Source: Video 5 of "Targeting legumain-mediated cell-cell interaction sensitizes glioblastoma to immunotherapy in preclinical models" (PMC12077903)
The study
The authors ask what legumain (LGMN), a protease made by tumour-associated macrophages, does in macrophages and in glioblastoma cells, using cultured cells, mouse tumour models and patient sequencing data.

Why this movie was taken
It belongs to a set of live-imaging recordings of macrophages with or without an LGMN inhibitor. Videos 5 and 6 are the pair for C11 (an LGMN inhibitor) in primary bone marrow-derived macrophages from healthy female C57BL/6 mice. Video 5 is probably the untreated control and Video 6 the C11-treated well, but neither the file nor the caption says which. Single panel, grey Incucyte image of cells in a 96-well plate, with no fluorescent marker described. The coloured circles and lines are taken to be the overlay from TrackMate, the tracking software used; the paper does not explain the colours, which run from blue at left to red at right and should not be read as a cell property. One image every 15 min for 24 h, which fits the 97 frames. No clock or scale bar is visible.

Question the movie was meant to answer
How do these macrophages move over the recording, and how does their speed compare with that in the paired movie?

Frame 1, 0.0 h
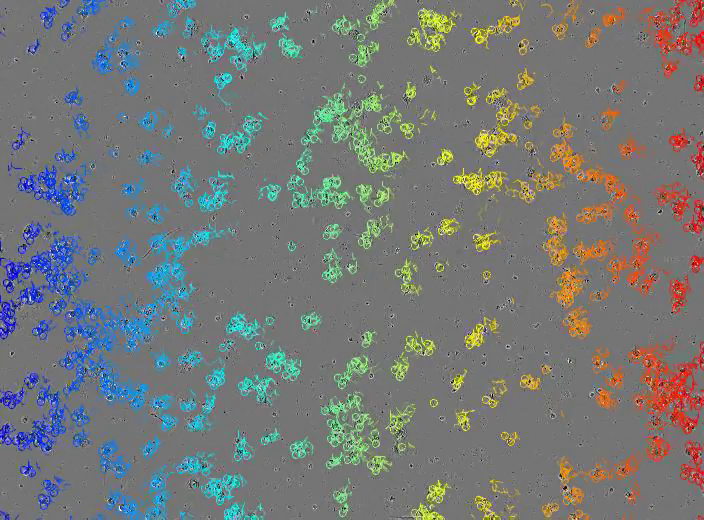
The system is a culture of primary mouse macrophages, grown from bone marrow precursors and settled on plastic. Macrophages generally crawl by pushing out actin-rich ruffles, gripping the surface through integrins and podosomes, and pulling the rear in with myosin. Without an imposed attractant gradient (none is described here), they usually wander and turn often, sensing neighbours and engulfing debris.

Legumain is an asparagine-specific protease that works mainly in endolysosomes, where it processes cathepsins B, H and L. It can also be secreted, and other work links it to MMP-2 activation and fibronectin breakdown [PMC9788469], so blocking it could plausibly alter adhesion or motility. In macrophage cell lines, lowering legumain reduced transwell migration [PMC6930372]. The paired movies test this with C11. This well is probably the untreated control, but that is not confirmed.

At the start, the macrophages lie unevenly, in loose groups and chains separated by nearly empty ground, which could reflect uneven seeding or mutual adhesion. Each small clover of tracker circles surrounds one textured body, so it probably marks a single cell rather than a cluster. Small, mostly unmarked dark bodies between them are probably debris, dead cells or cells the tracker missed. The track lines are already drawn at time zero, so they include later positions and are not evidence of past movement. Most are short and tangled around their cells, hinting at local wandering without a shared direction. One frame cannot give speed.

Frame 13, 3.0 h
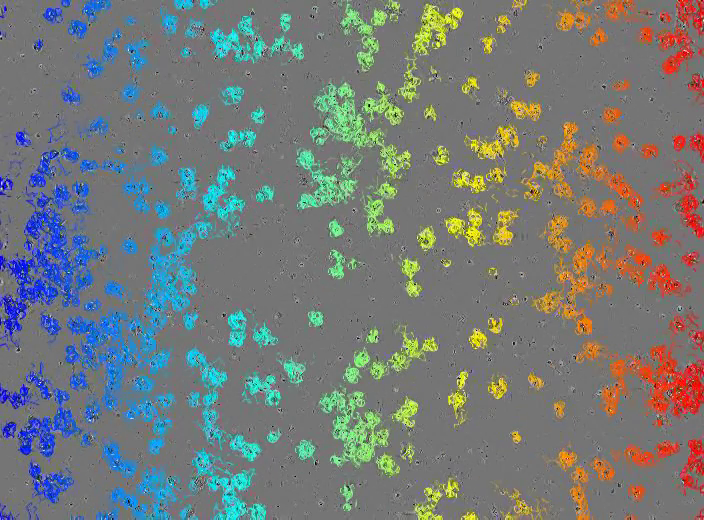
Over these three hours the macrophages mostly crawl locally, rearranging within and between neighbouring groups without a shared heading. Some cells barely leave their spot, while others shift by a few cell widths. Near the left edge, two dense groups have become a nearly continuous band, and gaps have opened and closed in smaller groups elsewhere. The large bare area left of centre stays mostly empty, so there is no sign of rapid dispersal into open ground. Actin protrusions that repeatedly extend, grip and retract in new directions would produce this pattern, probably with contact or adhesion between neighbours holding cells locally, though neither is visible here.

Many of the small dark bodies between the cells keep fixed places relative to one another while macrophages move around them, so they are probably debris or dead cells stuck to the plastic. The tracker sometimes circles one, which would add motionless tracks to a speed average.

The whole field, debris included, also jumps by up to nearly half a cell width at 0.25–0.75 h and again at 2.75–3 h. Part of the growing tangle therefore reports movement of the plate or stage, with ruffling, shifting organelles and swaps between the circles on one cell as further contributors. Track speed is an imperfect measure of whole-cell migration.

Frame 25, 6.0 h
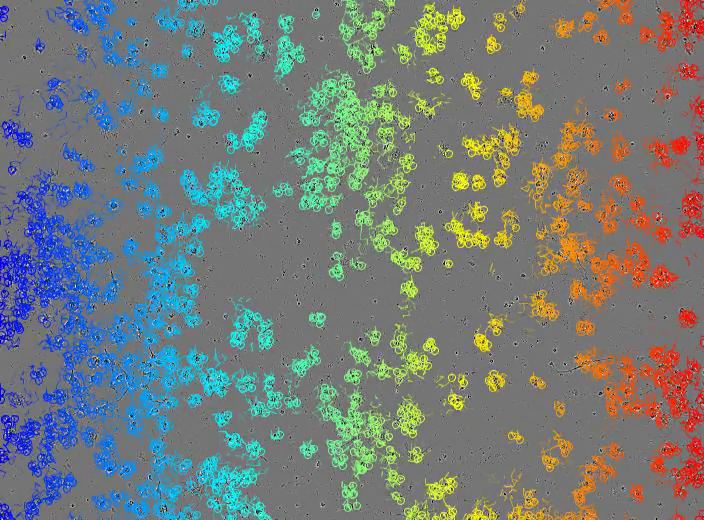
The macrophages in the crowded left side are extending and creeping into the gaps between them, while the culture as a whole stays put. The edge group and the chain facing the large bare area were separated by a lane holding a few cells; signal gradually fills much of it, mostly after 4.5 h, and some cells there look drawn out. The bare area still stays nearly empty, and the lone macrophage at its lower border has hardly moved. Two neighbours nearby become joined in an arch, which fits cells stretching toward each other and touching.

Probably actin-driven protrusion carries or lengthens cells in the crowded ground while integrin adhesions hold them locally; short-range attraction between neighbours is possible but unproven.

The tracked area rises from about 22% to 28% of the field, yet well-separated cells keep nearly the same footprint as at the start. General flattening is therefore not visible, and three hours is short for much division. More marked bodies, whether arriving or newly detected, fit better, though flattening inside the crowd cannot be judged. Another whole-field jump of nearly half a cell width, near 5 h, repeats the caution about reading spot speed as cell speed.

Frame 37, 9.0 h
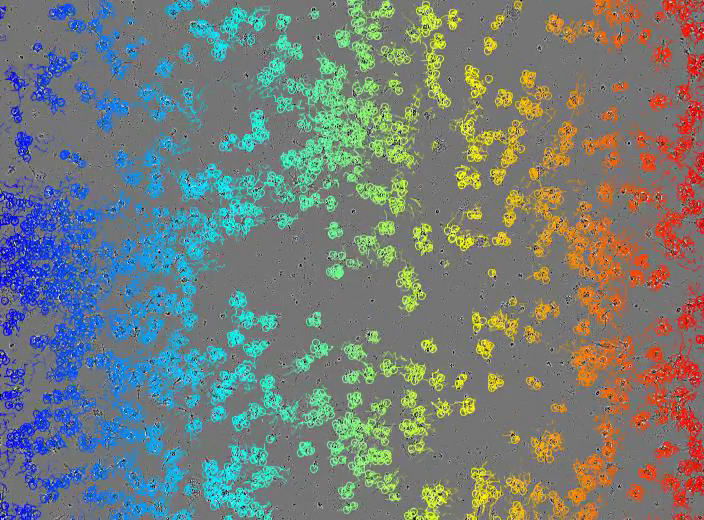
The macrophages keep spreading and linking locally, and two groups above the large bare area now join. At 6 h a gap with only a few cells separated them; cells progressively occupy it, mostly after 7.5 h, leaving a nearly continuous bridge. The bare area stays largely open, and the lone macrophage at its lower border ends almost where it began. Probably, protrusions find and hold neighbours more readily than cells commit to crossing open ground, though random wandering from crowded edges could also do this.

These links can be reversible: the arch I described at 6 h has broken into separate cells, which fits weak, temporary contacts rather than stable junctions.

Around 7 h tracks across the whole field stretch along one axis, and around 8 h along another, then relax. This is field shift, not turning cells: the immobile debris jumps with them, by about half a cell width at 7 h and three quarters at 8 h, and the paired well makes almost the same jump at 8 h. An anchored cell would be scored as moving in these intervals.

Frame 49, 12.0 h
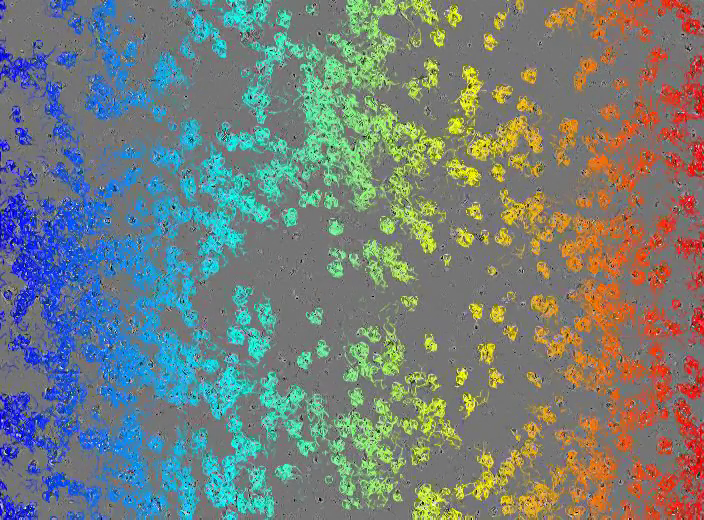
The macrophages in crowded areas keep loosening and remixing, while isolated ones stay anchored. The compact group at the left edge becomes less sharply bounded, and the gap between its inner neighbours and the small groups below the bare area fills, mostly after 11 h. Over the same time, the upper central group extends sideways until it nearly reaches its neighbours. The lone macrophage below the bare area and two others across it end almost where they began, so these changes are not net field drift.

Crowding may raise motility through contact or secreted cues such as chemokines, or protrusions may simply find neighbours more often there; more frequent spot swapping among packed cells could exaggerate the contrast. The stationary cells may be firmly adherent or poorly polarised. One average speed therefore probably blends at least two behaviours, making cell density important when comparing wells.

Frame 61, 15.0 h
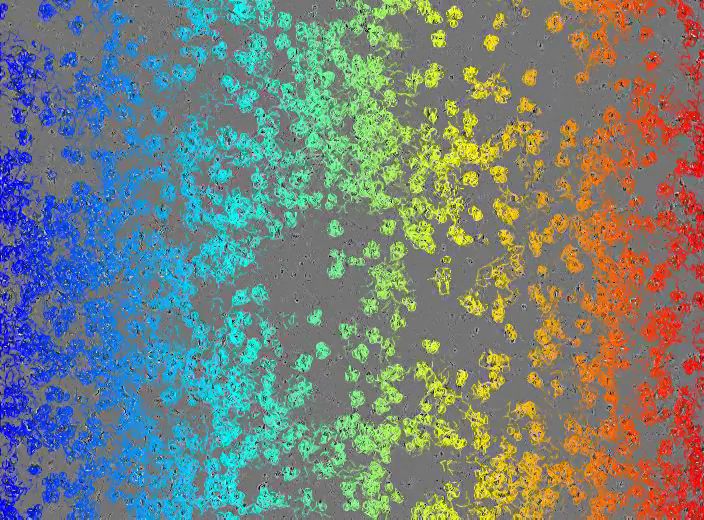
The macrophages keep occupying sparse ground without emptying the crowded ground, so the two become less distinct. Tracked area in the sparsest quarter of the field rises from about 16% to 24%, and in the densest quarter from 60% to 66%. On the crowded left side, gaps between the edge group and its inner neighbours fill gradually, most completely after 14 h, and the dense upper central group broadens into a looser network. To the right of the large bare area, cells bridge the gap between an upper and a lower group, mainly around 14 h. Repeated protrusion and contact with random turning could carry cells into the gaps, but dispersal alone would thin the crowd, so bodies must also be added or newly detected.

The lone macrophage below the bare area and the pair above it remain anchored, arguing against net field drift. Yet in the sparse area right of centre, long angular lines appear from about 13 h, ahead of the cells, because the tracker draws upcoming positions. Macrophages then follow them: one leaves the upper chain and travels about two cell widths between 13.5 and 14.75 h. Another body, first marked in open ground at 14.5 h, shifts about one cell width by 15 h; it could have landed, spread or only then been detected. Low density alone does not keep cells still.

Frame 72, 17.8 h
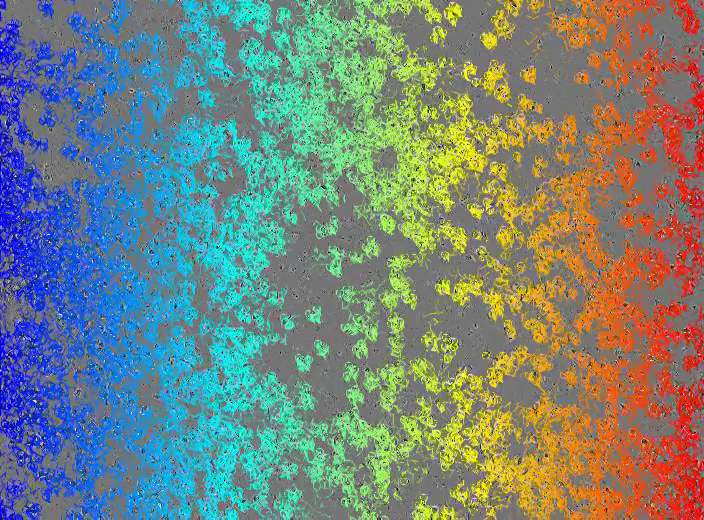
The macrophages are now spreading into the ground between their groups across most of the culture, joining them into wider networks. On the right, clusters separate at 15 h link up gradually, most clearly after 16.5 h. Crowded cells left of the large bare area also edge one or two cell widths into it, absorbing a pair that stood apart. Repeated protrusion and random turning would carry cells from dense ground into gaps, though no shared heading is visible. The dense ground does not thin as it would if cells were only leaving it: tracked area rises there too, so crawling within the field is not the whole explanation.

The lone macrophage at the bare area's lower border and its nearest neighbours hardly move, so this is not field drift. They keep compact spot sets of the same size as before, which argues against a uniform detection change or general flattening, but flattening inside the crowd, some division, arrival from the medium or entry from outside could add to the filling.

The long angular tracks I noted at 15 h fade by about 16 h, and macrophages now occupy the ground they led to: one sits as a compact clover in formerly bare ground from 15.25 h onward, and a short chain fills the ground beside it by 16.25 h. Those lines therefore mostly recorded real relocation, showing that a cell in sparse ground can move and then anchor.

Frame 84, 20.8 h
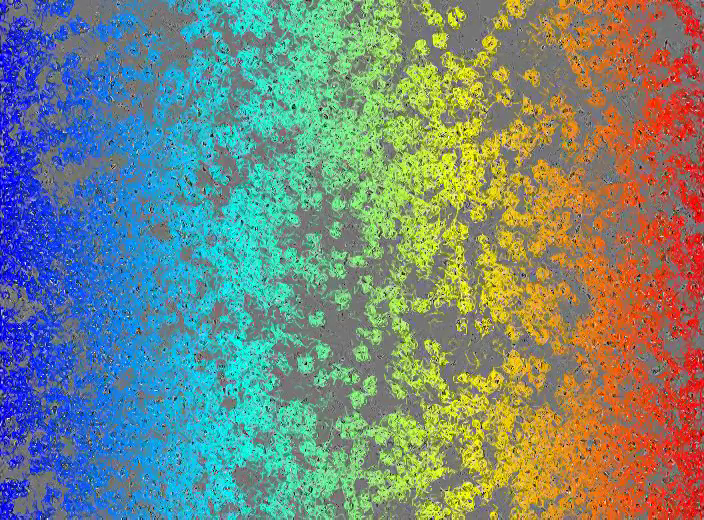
The macrophages are closing up the remaining gaps, and crawling alone probably doesn't explain it. Cells along the left margin of the large bare area extend inward and, mainly after 19.5 h, link with the small groups near its upper end, while gaps in the right-hand network also narrow. If cells were only dispersing, the crowded source regions should thin, but they become more continuous, with tracked area in the densest quarter rising from about 78% to 85%. Cells landing or entering from outside, division if the medium contains M-CSF, and extra spots within the crowd could each contribute. Flattening in the crowd is possible too, but the remaining isolated cells keep compact footprints, so it is not visible where single cells can be judged.

Contacts still turn over: right of centre, a loose group shrinks to one or two cells by 19.2 h, while macrophages above it reorganise downward into a column. The lone macrophage below the bare area, its neighbours and several isolated cells at the upper right barely move, so better coverage doesn't mean uniformly faster cells. The field jumps again near 20 h, stretching tracks everywhere, so movement around that time cannot be taken as crawling.

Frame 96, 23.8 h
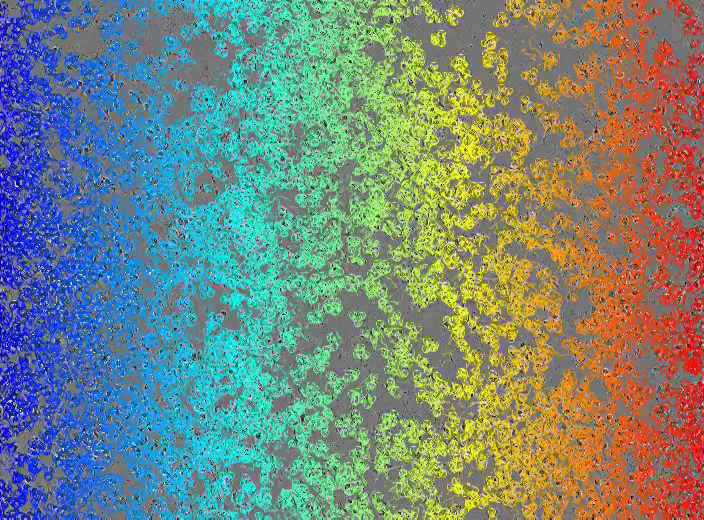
The macrophages keep filling open ground until about 22.5 h, after which the apparent thinning is mostly not cell behaviour. The upper part of the large bare area fills from its margins, mostly by 22.2 h. To its right, cells from above and below narrow the gap, and a column bridges it by 23.2 h. Protrusion and crawling from the margins, together with newly arriving or newly detected cells, could produce this.

From about 22.5 h tracked area falls, from about 68% to 62% of the field, and most visibly in dense ground. The paired well loses area at the same stage. The tracker draws upcoming positions, and these run out as the recording ends, so shorter lines probably explain most of the loss. The dense band left of the bare area looking more broken is therefore weak evidence that cells are leaving it. Empty patches at the upper left do widen from about 22.8 h, and some of that may be real local retreat.

Along the lower bare area, neighbours and newcomers draw up beside anchored cells, forming short chains, while the lone macrophage there keeps its place. Chains can thus form around anchored cells without showing that they have let go. Isolated cells at the upper right hardly move either, arguing against field drift.

Overall, the movie shows mostly local, undirected remodelling with no collective heading. It cannot by itself show whether C11 changes speed; that needs wells matched for density and tracking errors.

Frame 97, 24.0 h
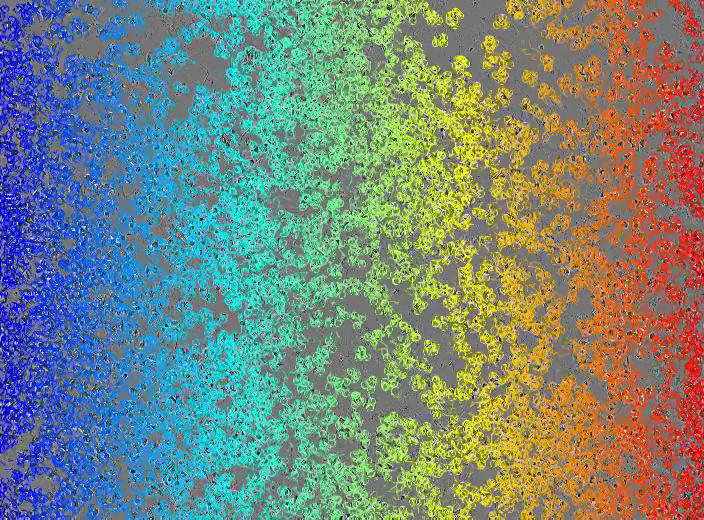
The macrophages hold nearly the same arrangement over this last 15 minutes, shifting at most locally. That fits their biology: in other work, mouse bone marrow macrophages given CSF-1 crawl at about 0.7 micrometres per minute [PMC3562318], so one interval allows roughly ten micrometres, less than a typical spread cell's width and just enough to extend a protrusion or change a contact. The isolated cells at the upper right stay in place, the main gaps in the right-hand network persist, and the empty patches at the upper left remain open.

The dense left edge keeps almost the same tracked area, and the open patches toward its lower end were already present more than an hour earlier, so there is no sudden retraction or separation there. Slight thinning nearer the centre fits the tracker having no later positions to draw. The final step therefore supports slow, local remodelling, and it shows why speed should be averaged over many intervals when the wells are compared.

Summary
Macrophages crawl by extending actin-rich protrusions, gripping through integrins and pulling in the rear; without an imposed gradient they usually wander. Here they start in loose groups (0 h) and remodel locally with no shared heading. The crowded left side fills first (6 h), groups join around the large bare area (9–15 h), and by 20.8–24 h broken networks occupy most of the field. Some contacts reverse, such as the arch that breaks by 9 h. A few macrophages relocate by one or two cell widths within about an hour (13.5–15 h), while several isolated cells stay put for many hours.

Tracked area rises about fourfold, from 16% of the field at 0 h to 68% by 22 h, in dense and sparse regions alike, and crawling within the field cannot create that. Well-separated cells keep the same footprint from 0 to 17.8 h, so general flattening or more spots per isolated cell does not explain it; more bodies are being marked. Division alone is unlikely, since long-term mouse bone marrow macrophage lines double in about three days even with M-CSF [PMC12159446]. Landing from the medium, entry from outside, delayed detection, and extra spots within crowds remain possible. The fall to 61% in the last 1.5 h is probably mostly track lines running out of later positions; the paired well shows it too.

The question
Partly for movement, not for the comparison. The macrophages move mostly locally and unevenly, with no collective direction. Relative to fixed debris, the lone cell below the bare area wanders no more than about a quarter of its width through 22 h and still lies there at 24 h. Speed cannot be read off: there is no scale bar, several spots can mark one cell, debris is sometimes tracked, crowded spots may swap identities, and the whole field repeatedly jumps by a third to three quarters of a cell width (near 0.5, 3, 5, 7, 8 and 20 h, among others). The jumps carry debris too, and the 8 h one also occurs in the paired well, so they would inflate track speed.

The paired movie starts with nearly twice the tracked area (30%) and reaches about 90% by 16 h, so crowding differs from the first frame and individual cells are lost earlier there. The treatment in each well is unconfirmed. Nothing here isolates C11's effect.

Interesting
1. Some macrophages stay anchored. The lone cell below the bare area keeps its place for 24 h, and isolated cells at the upper right do so from 15 to 24 h. They could be strongly adherent, poorly polarised or dying. I am confident of the immobility, not its cause. Test with a viability dye and live actin and podosome imaging.

2. Remodelling seems greatest in crowded ground, but cells in sparse ground also relocate, as at 13.5–15 h. Contact or secreted cues could raise motility, but more frequent encounters or spot swaps could mimic this. Confidence is low. Test with graded seeding, conditioned medium and sparse nuclear labelling, measuring each cell's speed against local density after registering frames on the debris.

3. Tracked bodies increase nearly everywhere in both wells. I am confident that tracked area rises and that isolated cells do not enlarge, but not that cell number rises fourfold. Test with nuclear counts, EdU incorporation, a rinse to remove floating cells before imaging, and a recheck of the raw images with fixed detection settings. If C11 changed attachment or survival, it could alter apparent speed through density without altering crawling.

